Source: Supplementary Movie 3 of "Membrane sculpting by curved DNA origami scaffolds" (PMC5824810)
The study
The authors build DNA origami rods of different curvature, inspired by banana-shaped BAR domain proteins, attach them to cell-sized artificial lipid vesicles through cholesterol anchors, and ask how shape and anchoring affect binding to the membrane and vesicle shape. No living cells are involved.

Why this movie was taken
It is one of a set comparing origami variants during osmotic deflation. A giant unilamellar vesicle made of DOPC was pre-incubated with QR3, a quarter-circle origami carrying three cholesterol anchors on its lateral side, so that the face turned to the membrane has zero curvature. Green is the origami (Atto488); red is the membrane lipid (DOPE-Atto655); overlap can look yellow. A concentrated glucose solution in buffer is added at t = 0 s, raising the outside osmolarity by about 10%. Single panel, confocal, with images typically taken at the vesicle's equatorial plane. The printed clock runs from -73.653 s to 108.541 s over 95 frames, about 1.9 s apart on average. Scale bar 10 µm.

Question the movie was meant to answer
How, if at all, does a vesicle carrying this origami variant change in size or shape after hyperosmotic stress?

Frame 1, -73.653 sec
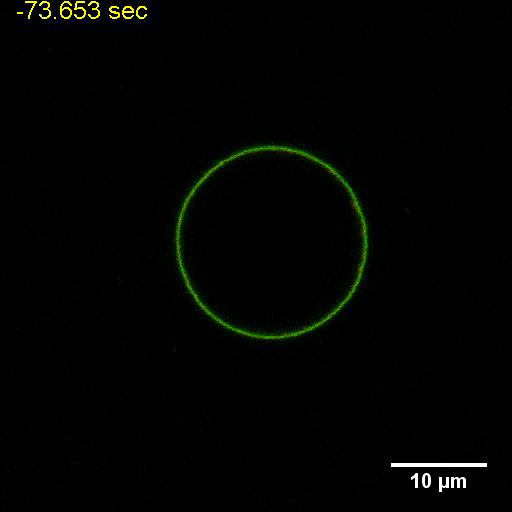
The vesicle is a single closed DOPC bilayer, fluid and nearly inextensible, around a watery lumen, with a coat of QR3 origami held on by cholesterol anchors inserted in the outer leaflet. Water crosses such a bilayer far faster than sugar or salt, so the vesicle behaves as an osmometer. The coming 10% rise in outside osmolarity should draw out roughly 9% of its volume while the lipid area stays almost fixed. The freed area must go somewhere: into a flattened or undulating outline, into buds or tubes, or into invaginations. The test is whether QR3, whose rod is curved but whose anchored face is flat, steers that choice; BAR domains, by comparison, can impose curvature through a curved binding face.

At 74 s before the glucose, the vesicle is a smooth sphere in cross-section, about 20 µm across, with no buds, tubules or facets, as expected when the enclosed volume nearly fills the available area. QR3 signal follows the whole contour almost evenly, so the origami binds without visible clustering, while lumen and surroundings stay dark, placing most detectable origami on the membrane. At this density the coat produces no deformation resolvable here. The lipid dye is faint beneath it, so QR3 mainly traces the shape.

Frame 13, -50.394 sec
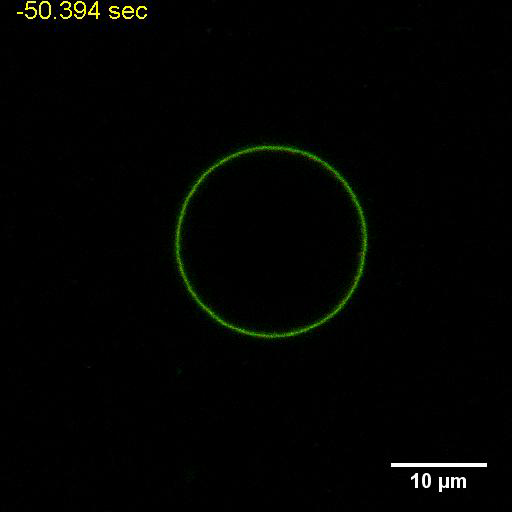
The vesicle is holding at osmotic equilibrium: over these 23 s of baseline it stays a smooth sphere 19.6 µm across, steady to within about 0.05 µm. Water is presumably still exchanging across the bilayer, but with no net flow, because the solutions on the two sides are balanced. A constant size also argues against a gross leak or slow evaporation-driven shrinkage, so any contraction after the glucose arrives can be compared with a steady starting point.

The QR3 coat remains continuous and even, with no patches growing or origami visibly shedding into the medium, so the cholesterol anchoring appears stable on this timescale. The outline shows no resolvable undulations, which suggests little excess area, though finer fluctuations could escape confocal resolution. Most faint lipid-dye specks along the rim last a single frame and may be detection noise, but one glides about 3.4 µm along the inner face during the first 8 s. That one is probably a small lipid particle or membrane remnant diffusing against the bilayer. It makes no bulge, so it is not a bud.

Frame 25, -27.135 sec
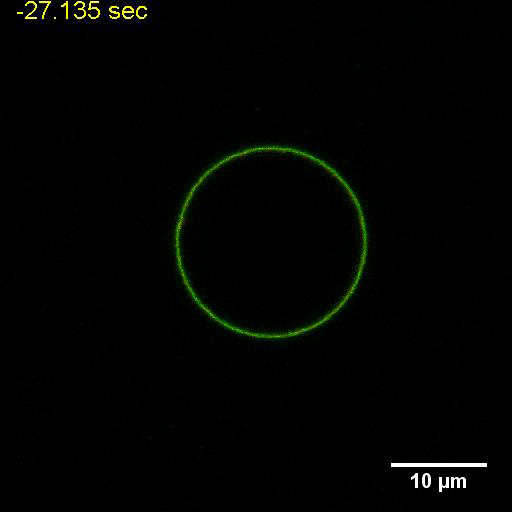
The vesicle is still at osmotic balance 27 s before the glucose, and nothing has changed beyond frame-to-frame flicker. Its diameter stays at 19.6 µm and its outline circular, so 46 s of baseline now show no measurable net water loss. Bound QR3 is also not slowly reshaping the membrane. This does not yet show that QR3 lacks bending activity, because a nearly full sphere has little spare area from which to make buds or tubes; deflation will supply that area.

The QR3 signal remains continuous around the rim, without growing clusters or obvious bleaching, consistent with stable cholesterol anchoring. The brief lipid-dye specks often sit on the inner edge of the QR3 contour. The lipid and QR3 contours otherwise coincide to within a few tens of nanometres, so a channel mismatch does not explain them. A few tiny uncoated lipid particles in the lumen are the likeliest source, mixed with detection noise. None grows into a resolvable invagination.

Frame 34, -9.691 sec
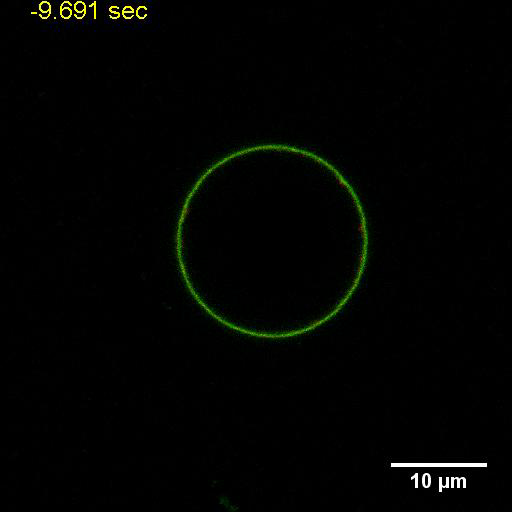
The vesicle stays at osmotic equilibrium to within 10 s of the glucose addition, holding its circular outline and 19.6 µm diameter under an even QR3 coat. Sixty-four seconds of baseline thus show no resolvable net water loss or origami-driven bending.

One small lipid-dye spot on the inner side of the rim is distinct at about -23 and -21 s, is lost, then shows at a similar site at -9.7 s, where the QR3 contour is also slightly thickened. A tiny lipid particle or membrane fold tethered to the bilayer, diffusing through the thin optical section, would explain the coming and going; separate particles passing by would too. Another speck drifts about 2.7 µm along the opposite inner face over the last 8 s, as a mobile particle would. Neither grows, so they are not evidence of invagination.

Faint QR3-positive material enters the medium well away from the vesicle, probably a drifting origami aggregate or coated lipid fragment; nothing is seen leaving the membrane.

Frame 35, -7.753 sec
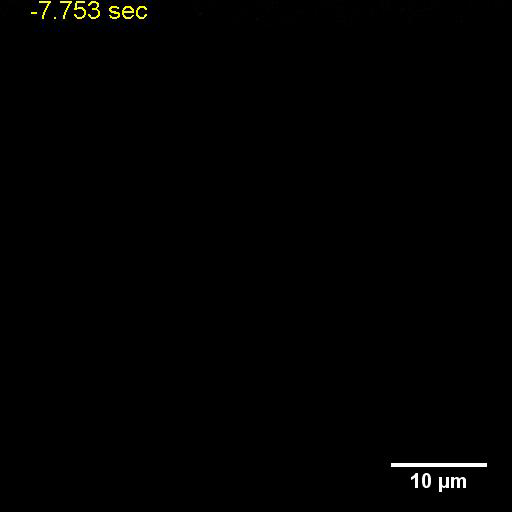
The vesicle's state is unknown at this moment, because the QR3 and lipid-dye signals both vanish within one 1.9 s interval, along with nearly all the faint background speckle. This is probably an interruption of illumination or detection, perhaps to allow the glucose to be pipetted in, and not a membrane event. A bursting vesicle would be expected to leave bright lipid and origami fragments or a resealed smaller vesicle, and shed QR3 would spread as haze while the lipid remained. A vesicle swept away or out of focus would still leave background signal. Osmotic water loss cannot empty the field either, since a 10% osmolarity rise should narrow a sphere of this size by only about 3% if it stayed round.

The last usable baseline is therefore the round, roughly 20 µm vesicle at -9.7 s. Anything that happens in the dark, including early mixing or displacement by flow, will have to be inferred once signal returns.

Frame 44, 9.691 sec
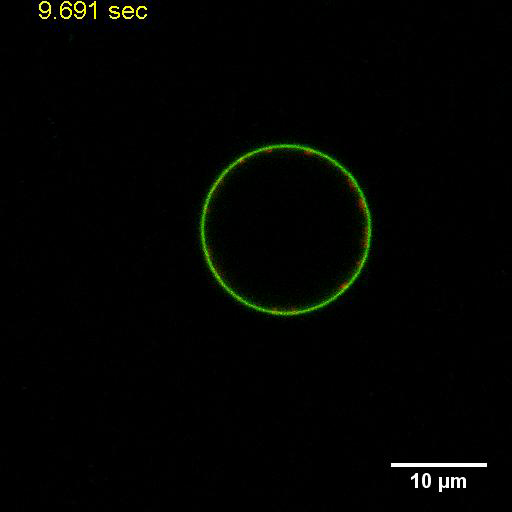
The vesicle has survived the glucose addition as one closed bilayer with its QR3 coat intact, and it has already lost much of its water. Signal is absent through time zero and until at least 7.8 s, so the first osmotic response went unseen. At 9.7 s the contour is still circular and smooth but only 17.4 µm across, against 19.6 µm before. The rim is as sharp as in the baseline, whereas an off-equator cut narrow enough to give this diameter would smear the sloping wall, so most of the narrowing is real. For a sphere it means about 30% less volume, more than the 9% expected from a fully mixed 10% rise; a locally stronger glucose pulse is possible.

QR3 along the rim is about 1.35 times brighter, close to the 1.27-fold fall in visible area. If detection was unchanged across the gap, the origami has stayed bound and become more densely packed.

No buds, tubes or invaginations are resolved, but about a dozen discrete lipid-dye patches now lie along the inner rim, where the baseline had only stray specks. The two contours still coincide between patches, so these are structures on the inner face and not a channel mismatch. Small inward folds of the freed membrane are the likeliest reading.

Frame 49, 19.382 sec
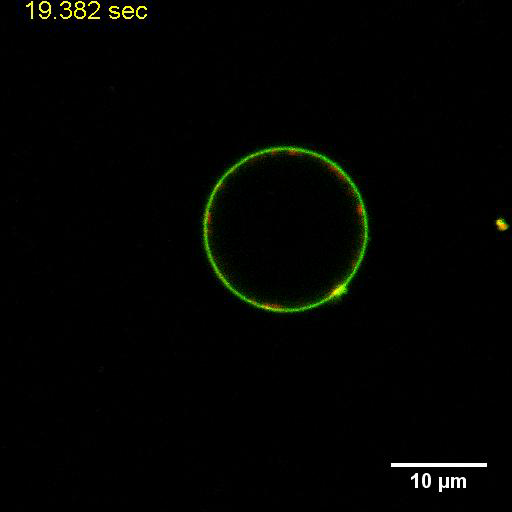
The vesicle keeps losing water while staying round: its diameter falls from 17.4 to 16.8 µm, fast at first and then slowing, with a time constant of about 5 s. That decelerating course fits efflux running down toward a new osmotic balance. The rim stays as sharp and bright as before, so the section is not sliding off the equator and the loss is real, about 10% of the volume in 10 s.

A smooth, round outline leaves a further 7% of the area to be accounted for. As the contour shrinks, lipid-dye patches on its inner face become stronger, which suggests that freed membrane is being tucked inward in folds too small to resolve.

At 13.6 s a spot rich in both QR3 and lipid appears on the outer rim, brightens by 15.5 s, then stays put, projecting slightly outward. It may be folded or budded excess membrane. However, a similarly labelled particle drifts through the medium at the same time, with no visible detachment from the vesicle, so a docked lipid–origami aggregate, or one brought into the section, is equally plausible. The rest of the coat stays even, with no resolved tubes or invaginations.

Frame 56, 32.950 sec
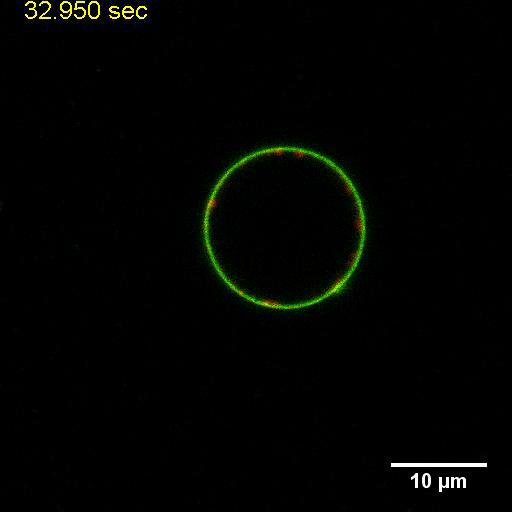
The vesicle has almost finished contracting: its diameter eases from 16.8 to 16.7 µm by 27 s, where water efflux is levelling off. The later fall to 16.4 µm at 33 s is probably not water loss, because the lipid patches and the outer spot fade with it, as expected if the optical section is beginning to drift. The outline stays circular and the QR3 coat continuous. The contraction seen since 9.7 s is thus about 4% in diameter, or 11% of the volume.

The QR3- and lipid-rich spot stays at its site on the rim but dims, mostly after 27 s, without growing into a bud or tube. It is probably leaving the optical section; loosening or partial detachment is less certain, since nothing is seen departing.

Lipid-dye patches stay distributed along the inner face all around the rim. Neither a sideways nor an axial channel offset explains them, since an offset would shift the whole lipid contour and not only separate patches. Small inward folds depleted of QR3, which might store the missing area, or attached lipid particles would fit; no fold is resolved.

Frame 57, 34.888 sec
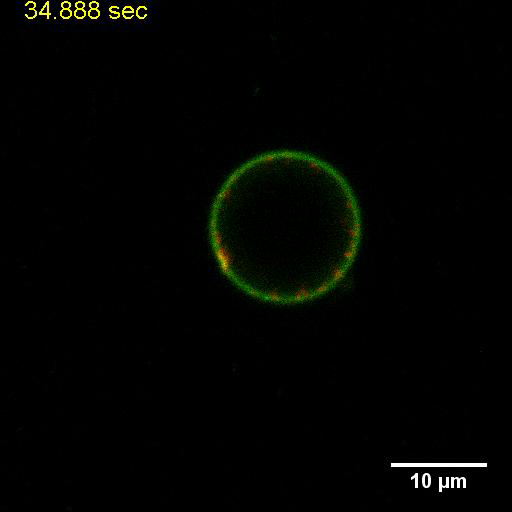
The vesicle has most likely shifted relative to the optical section, and has not suddenly lost water. The rim narrows from 16.4 to 15.0 µm in 1.9 s, which as real shrinkage of a sphere would cost over a fifth of its volume just after efflux had levelled off. The QR3 contour also becomes twice as broad and much dimmer, with faint haze inside it, as expected where a sphere's wall slopes through a section roughly 3.5 µm off the equator. Mild settling, flow or refocusing could each do this, so this drop should not be counted as osmotic contraction.

The outline stays circular, with no resolved tubes or buds. A spot rich in both lipid and QR3 now sits on the rim opposite the earlier one, where only faint haze remains. It probably lies at a different height and was brought into view, though fresh local folding is possible. Discrete lipid-dye patches still hug the inner face at this height too, so they are spread over the vesicle surface and not confined to the equator.

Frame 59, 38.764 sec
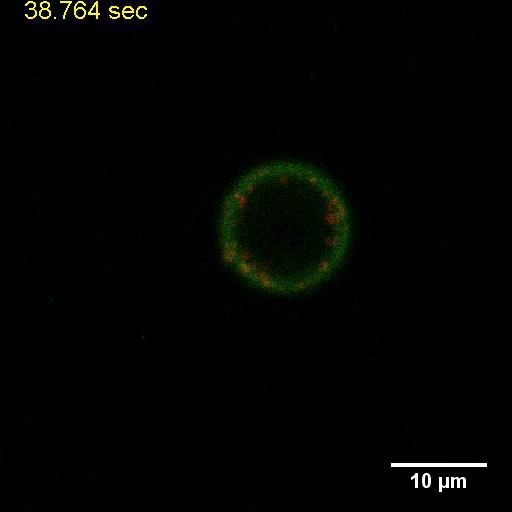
The vesicle has most likely shifted further from the optical section, so this frame says little about its water loss. Its rim holds at about 14.9 µm until 36.8 s, then drops within one 1.9 s interval to a band centred at roughly 12 µm. Real shrinkage of a sphere by that much would lose about half its volume, far beyond a 10% osmotic step. The QR3 coat also spreads into a band about 2 µm wide and dims, as expected where the section grazes the sloping wall, perhaps 6 µm from the equator of a sphere about 16.6 µm across. The stepwise movement suggests flow or refocusing more than steady settling.

The coat stays continuous and circular here, arguing against large facets or tubes near this height. Lipid-rich spots now dot both the outer and inner parts of the band, so the patches seen in profile at the equator are separate small structures scattered over the membrane. Lipid–origami particles or small folds at different heights would both fit. In so oblique a cut, "inside" may simply mean closer to the pole, not in the lumen.

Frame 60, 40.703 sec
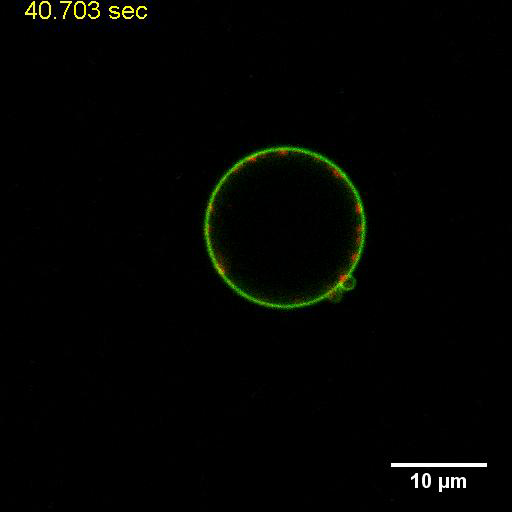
The vesicle is probably back near its equator in the optical section: the rim sharpens and widens from about 12 to 16.4 µm within 1.9 s, far too fast for osmotic refilling. This confirms that the collapse after 33 s was mainly a focal shift. The diameter is back close to the 16.7 µm reached by 27 s, so water efflux has almost stopped and the lasting drop from 19.6 µm is real contraction, not an off-equator cut. Glucose locally stronger than the nominal 10% rise remains possible.

A hollow, QR3-coated vesicle about 1.5 µm across now sits against the outer face, beside a fainter companion. They may be outward buds storing excess membrane, or docked vesicles; their formation and any connecting neck are unseen. Together they would hold only about 14 µm² of membrane, some 4% of the visible area that has gone. Lipid-dye patches still hug the inner face of this sharp rim, favouring attached lipid material or small inward folds.

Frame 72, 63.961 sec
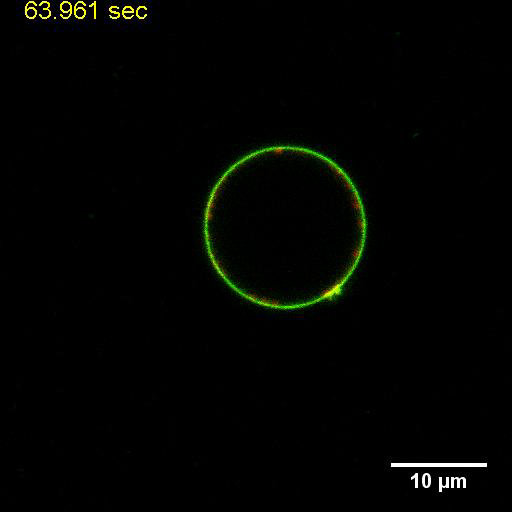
The vesicle appears to have reached a new osmotic balance: after regaining 16.6 µm at 44.6 s as the section settles, it stays circular and narrows by only 0.1 µm over the next 19 s, so net water efflux is almost over. The rim is now as sharp as in the baseline, so the drop from 19.6 µm is real. QR3 along the contour is about 1.5 times brighter than before glucose while the visible area is 1.4 times smaller. If detection was unchanged, nearly all the origami has stayed on the contour and become more crowded. The lipid between patches has brightened only about 1.2 times, as if spare bilayer were drawn into the inner patches and left QR3 behind.

The two hollow structures are last resolved at 42.6 s. A compact patch rich in QR3 and lipid, with a hazy outer fringe, replaces them and persists without extending into a tube. A small focal shift across one cluster of docked vesicles or buds explains this more simply than collapse, and no neck is visible. Several inner lipid-dye patches persist near their sites, favouring attached material over passing particles, but none grows inward. QR3 produces no resolvable global reshaping here.

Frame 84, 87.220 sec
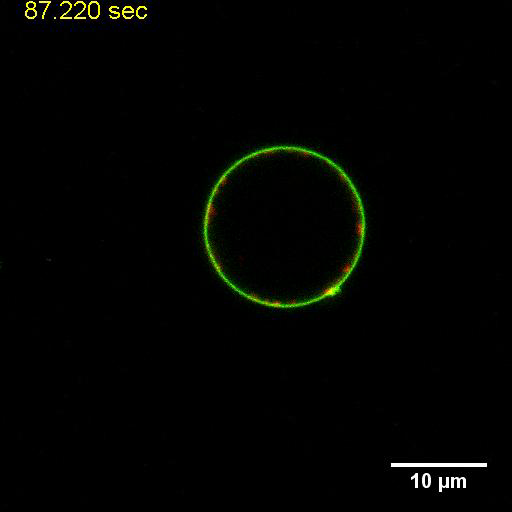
The vesicle is holding at its new osmotic balance: it remains a smooth circle that narrows by under 0.1 µm, to about 16.45 µm, in 23 s. Any remaining water loss is at most 1–2% of the volume, too slow to separate from slow mixing, evaporation or focal drift. The QR3 coat stays continuous and sharp, and the membrane develops no facets, tubes or travelling undulations that the confocal can resolve. Flat-faced QR3 therefore causes no delayed global reshaping here.

The outer patch rich in QR3 and lipid stays at its site, but its hazy fringe shrinks and it looks more compact by 87 s. It is not growing, so it is not continuing to draw in membrane visibly; a rotating or slightly refocused docked cluster would suffice.

The lipid-dye patches on the inner face flicker in shape, but many can be followed for 20 s or more, wandering about 1 µm along the rim. Such slow sliding fits small attached structures or inward folds carried in the fluid bilayer. They carry far less QR3 for their lipid than the rim does, so folds lined with the full outer coat are unlikely; folds that leave the origami behind remain possible.

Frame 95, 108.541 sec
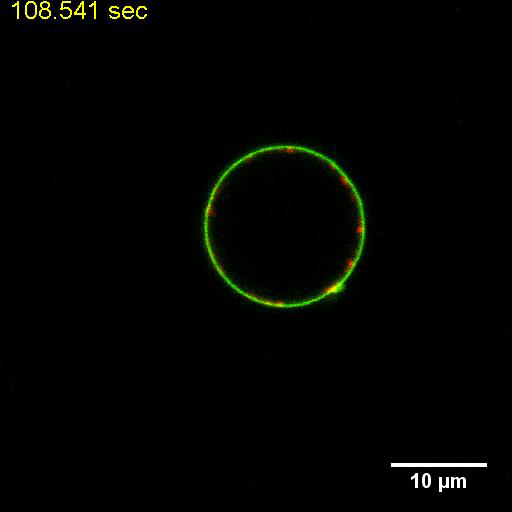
The vesicle ends the movie at its new osmotic balance, a smooth circle about 16.45 µm across, unchanged over the last 21 s. QR3 remains evenly bound and the membrane forms no resolvable facets or tubes, so the flat-faced coat permits contraction without visible global bending. This fits its lack of a curved binding face. In companion movies of this set, a vesicle with non-binding Q0 also shrinks and stays round, whereas concave Q3 vesicles grow outward tubes and convex QI3 vesicles become crumpled; that makes binding-face shape a likely cause, though each movie shows only one or two vesicles. The 16% narrowing exceeds what a 10% osmotic step explains, but the Q0 vesicle narrows by about 14% too, so the excess is not special to QR3.

The outer cluster of lipid and QR3 flickers in shape but stays in place without growing.

Several inner lipid-dye patches flicker yet stay near their sites, moving only about 1 µm in 21 s. Small structures drifting freely in fluid DOPC would probably wander further, which makes anchored or slowly moving lipid structures more likely. They could be small inward folds that exclude QR3 and hold spare area, but no neck or invagination is resolved.

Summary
A DOPC vesicle behaves as an osmometer: water crosses the bilayer faster than sugar, so raised outside osmolarity draws water out while membrane area stays nearly fixed. QR3, held by cholesterol anchors, could influence where the spare area goes. From -73.7 to -9.7 s the vesicle was a stable, evenly coated circle 19.6 µm across. Signal was lost from -7.8 to 7.8 s, hiding the first response. At 9.7 s a smooth vesicle 17.4 µm across appeared, presumably the same one. It narrowed to 16.7 µm by 27 s with a time constant of about 5 s, as water efflux ran down. The apparent collapse at 34.9–38.8 s was a focal shift: the rim broadened and dimmed, then returned sharp at 16.4–16.6 µm. The diameter then crept only to about 16.45 µm by 108.5 s. The QR3 coat stayed continuous and became about 1.5 times brighter along the contour. Discrete lipid-dye patches dotted its inner face, and small hollow structures sat outside it at 40.7–42.6 s, later appearing as a compact cluster.

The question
Answered for this vesicle in the imaged plane. After the hyperosmotic step it becomes smaller but stays round, without resolved tubes, facets or large invaginations; compare -9.7 s with 27, 44.6 and 108.5 s. The rim is as sharp after as before, so the 16% narrowing is real and not defocus, though most of it falls in the dark interval. For a sphere it means about 40% volume loss, against roughly 9% expected. Vesicles in the companion movies narrow similarly, by about 14% with non-binding Q0 and 16% with Q3, so the extra shrinkage belongs to the assay, perhaps through locally stronger glucose, and not to QR3. What differs is shape: Q0 and QR3 vesicles stay round, Q3 vesicles grow outward tubes and QI3 vesicles crumple. This supports the flat binding face as the reason QR3 does not bend the membrane, although each movie shows only one or two vesicles.

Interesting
First, about 13–16 lipid-dye patches line the inner contour after glucose, against a few stray specks before, and many persist for 20 s or more while sliding about 1 µm. They could be small inward folds or tubes storing spare area, poor in QR3. Confidence is moderate: attached lipid particles remain possible. In other work, deflated vesicles store area in inward buds (POPC, PMC10859933) or in inward tubes too thin to resolve (DOPC/DOPG, but not regularly in pure DOPC, PMC6081385). The Q0 vesicle also gains lipid lumps, some projecting inward, so bound origami is not required. Bleaching recovery and re-swelling would test whether they connect to the membrane.

Second, the visible area fell by about 29%, yet QR3 brightness times area stayed within about 10%, while lipid between the patches rose only about 1.2 times. If detection was unchanged across the gap, the origami stayed on the contour and crowded there while bilayer moved into QR3-poor stores. Calibrated imaging through the glucose addition would settle this.

Third, the hollow structures outside the rim could be connected buds or docked vesicles, and hold only about 4% of the lost visible area. Docking seems at least as likely, because no formation or neck was seen. Bleaching one and watching for lipid recovery would test continuity.

